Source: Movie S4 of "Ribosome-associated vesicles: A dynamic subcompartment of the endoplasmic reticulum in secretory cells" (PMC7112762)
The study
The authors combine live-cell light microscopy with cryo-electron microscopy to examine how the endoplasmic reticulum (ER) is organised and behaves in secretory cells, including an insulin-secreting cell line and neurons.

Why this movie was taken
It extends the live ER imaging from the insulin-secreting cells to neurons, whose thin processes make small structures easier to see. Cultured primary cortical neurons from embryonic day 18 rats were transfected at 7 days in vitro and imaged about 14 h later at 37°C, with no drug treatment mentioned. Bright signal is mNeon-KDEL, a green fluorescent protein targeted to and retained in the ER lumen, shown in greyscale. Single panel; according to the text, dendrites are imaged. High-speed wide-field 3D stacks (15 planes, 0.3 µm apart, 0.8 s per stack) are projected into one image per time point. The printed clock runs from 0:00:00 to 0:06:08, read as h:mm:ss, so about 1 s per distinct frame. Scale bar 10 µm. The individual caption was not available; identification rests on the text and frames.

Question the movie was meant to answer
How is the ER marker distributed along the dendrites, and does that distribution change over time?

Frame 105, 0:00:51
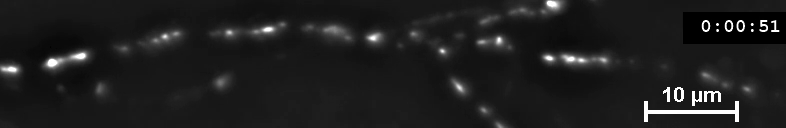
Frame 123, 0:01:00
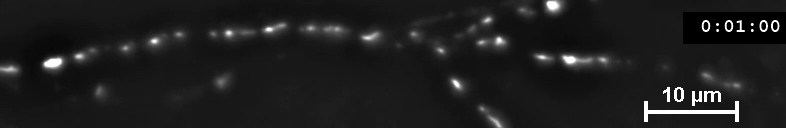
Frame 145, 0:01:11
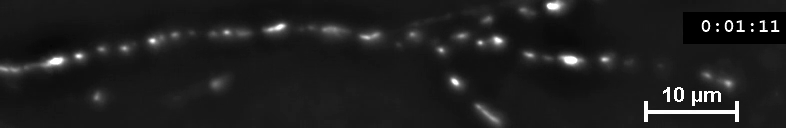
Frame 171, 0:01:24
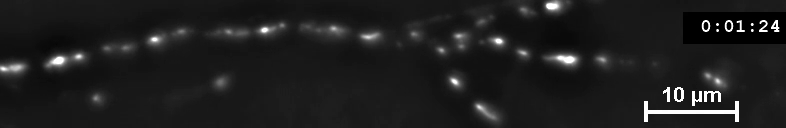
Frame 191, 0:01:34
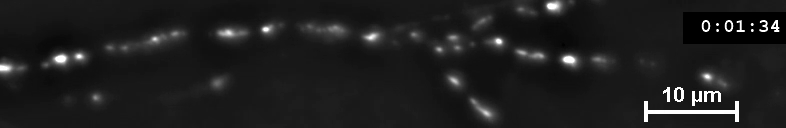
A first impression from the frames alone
A thread briefly spans two ER bodies, then the gap goes dark and the receiving body is brighter. Seen in frames: a tapering tail becomes a faint continuous thread about 2.5 µm long at 1:11 to 1:13; by 1:23 the gap is dark and the outermost cluster is much brighter. This is one of the clearest cases where a carrier-like transfer is resolved as a tubule. Inference: many apparently detached parcels could be swellings on tubules that become visible only while filled. Dose-like delivery with the bridge disappearing afterwards suggests a transient conduit, by fusion then fission or by opening then collapse.

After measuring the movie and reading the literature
One ER thread spans a gap, then empties
Once in this movie (1 of 4 crossings of the same gap), a bright blob of endoplasmic reticulum in a neuron's thin process pushed out a tipped thread that bridged a dark gap of about 2 µm for about 8 seconds, then darkened from the sending end while the receiving blob grew brighter.

What cannot be tested here comes first: there is no membrane marker, bleaching or perturbation, so fusion, scission and motor drive stay inferred. And this is one event: of four packets that cross this gap, one leaves a thread.

A row of bright ER bodies lies along the neurite, separated by gaps that look empty of luminal marker. At 1:08-1:13 a small bright tip leaves the second body and moves left at 0.39 µm/s, trailing a thread. It reaches the outermost body, and for a few seconds the thread is strikingly even: 72 grey levels, s.d. near 3, against 13-17 beforehand. The gap stays bridged for about 8 s. The first reader's observation is confirmed, with the tip as an added detail and a span nearer 2 µm.

The ending is ordered. Half-brightness is lost at the sending end by f157 and near the receiver by f175. A tubule released at its base and drawn into its target would do this. So would a fixed tube draining the same way, and the slow sweep, 0.12 against 0.39 µm/s, gives that rival real weight.

Did marker cross? Measured from the moment extension began, gap and donor losses explain 84-95% of the receiver's gain; among 352 equal windows, only those starting at f141-143 show all three changes at that size. Measured from before the event they explain only 27-42%, because total signal in the segment rose by about 8,000 as the tip emerged. Clipping in the donor may explain this; supply from the right is also possible. The image is an extended-depth-of-focus projection, so transfer is likely, not proven. Supply from the left edge is unlikely: border columns stay flat until f169, and then a wave leaves the view. That exit also leaves open a carrier passing by without fusing.

The wider inference, that many lone parcels are swellings on tubules, is not supported: 3 of 4 crossings leave no thread above the floor. Dark halos mean thinner links could be missed.

S5 is an excerpt of the same recording, so no repeat exists. The paper plots another moving punctum from this neurite (Fig. S2) and shows tubule-linked bodies in fixed fibroblasts (Fig. 2), but no passage read describes this handover. The nearest paper opened, PMC6876568, already shows ER branches elongating, breaking and retracting. What is left is a single, well-measured neuronal example of a link emptying as its partner brightens.

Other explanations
A) A narrow tubule fills, then drains or collapses from the donor end, membrane remaining: about 0.3. For: slow ordered emptying; lumen marker cannot show empty membrane; halos hide faint signal. Against: a distinct tip precedes the thread. Simple uniform fading was not seen.
B) An elongated carrier leaves the donor and passes over or beside the receiver without fusing, then leaves the view: about 0.15. For: a wave moves left inside the receiver (x=14 at f161 to x=0 at f173) and exits. Against: thread joined to the donor for about 8 s.
C) Receiver filled mainly from beyond the left edge: about 0.03. Edge columns flat to f167 and the visible edge wave moves outward. The unclosed pre-event balance does not point to this edge, since edge columns changed by only -77 to +24 over the windows ending at f163-167.
D) Artefact (focus, splice, display, drift): about 0.02. Whole-frame signal +0.2%, control region +5.7% against about +60% in the receiver; kept frames all distinct.
The wider inference, that many detached parcels are swellings on tubules, is not supported: 3 of 4 crossings never raise the gap minimum by 25 levels (peak minima 43, 39, 38 over about 20). Those small rises, and a static faint spot near x=43 after the second crossing, leave thinner links possible.

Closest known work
Nearest, opened: PMC6876568. Reticulon makes elongating ER branches constrict, break and retract, followed with a KDEL marker. Same: extension, loss of connection, withdrawal. Differs: COS-7 with reticulon overexpressed, no neurite, no partner body gaining signal.
PMC2668765 (opened): reversible ER fission in hippocampal dendrites; says beads linked by thin tubules cannot be excluded. Differs: NMDA-induced, vesicles largely stationary.
PMC13317608 (opened): fragmented neuronal ER has about 75-fold lower luminal mobility, modelled as spheres joined by narrow tubes. Differs: bulk FRAP after RTN3a overexpression.
PMC11455953 (opened by keyword): REEP1-4 vesicles from ER; no transfer found.
PMC11643642 (opened, no keyword match; abstract only): luminal flow in contracting tubules.
PMC7090928 (not opened, abstract): motor- and microtubule-tip-driven ER tubule extension.
The source paper's ref. 65, a mobile vesicular ER subcompartment in hippocampal dendrites, was not found or opened.
Left as new: one live example, without drug, in a mammalian neurite, of a link forming and emptying between two apparently separate ER bodies while the second brightens.

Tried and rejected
Influx from the left edge (flat until f169). Uniform fading (half-fall times ordered). A persistent gap between tip and receiver (gap minimum 59-67 at f147-153 along the path). Splice or global brightness change. A 12-gap automatic scan listed many 'bridges'; fixed windows over drifting blobs make it unreliable, so none is counted as a repeat, nor as evidence of absence elsewhere. Frames 341-401 show short tails and a rightward transfer but no equally clear thread. S5 rejected as a replicate. Signal balance of the other three crossings does not show a receiver gain matched by donor loss (for example f203-223: receiver -4,769, donor -9,792). My earlier claim of near-complete balance was narrowed after the pre-event baseline failed.

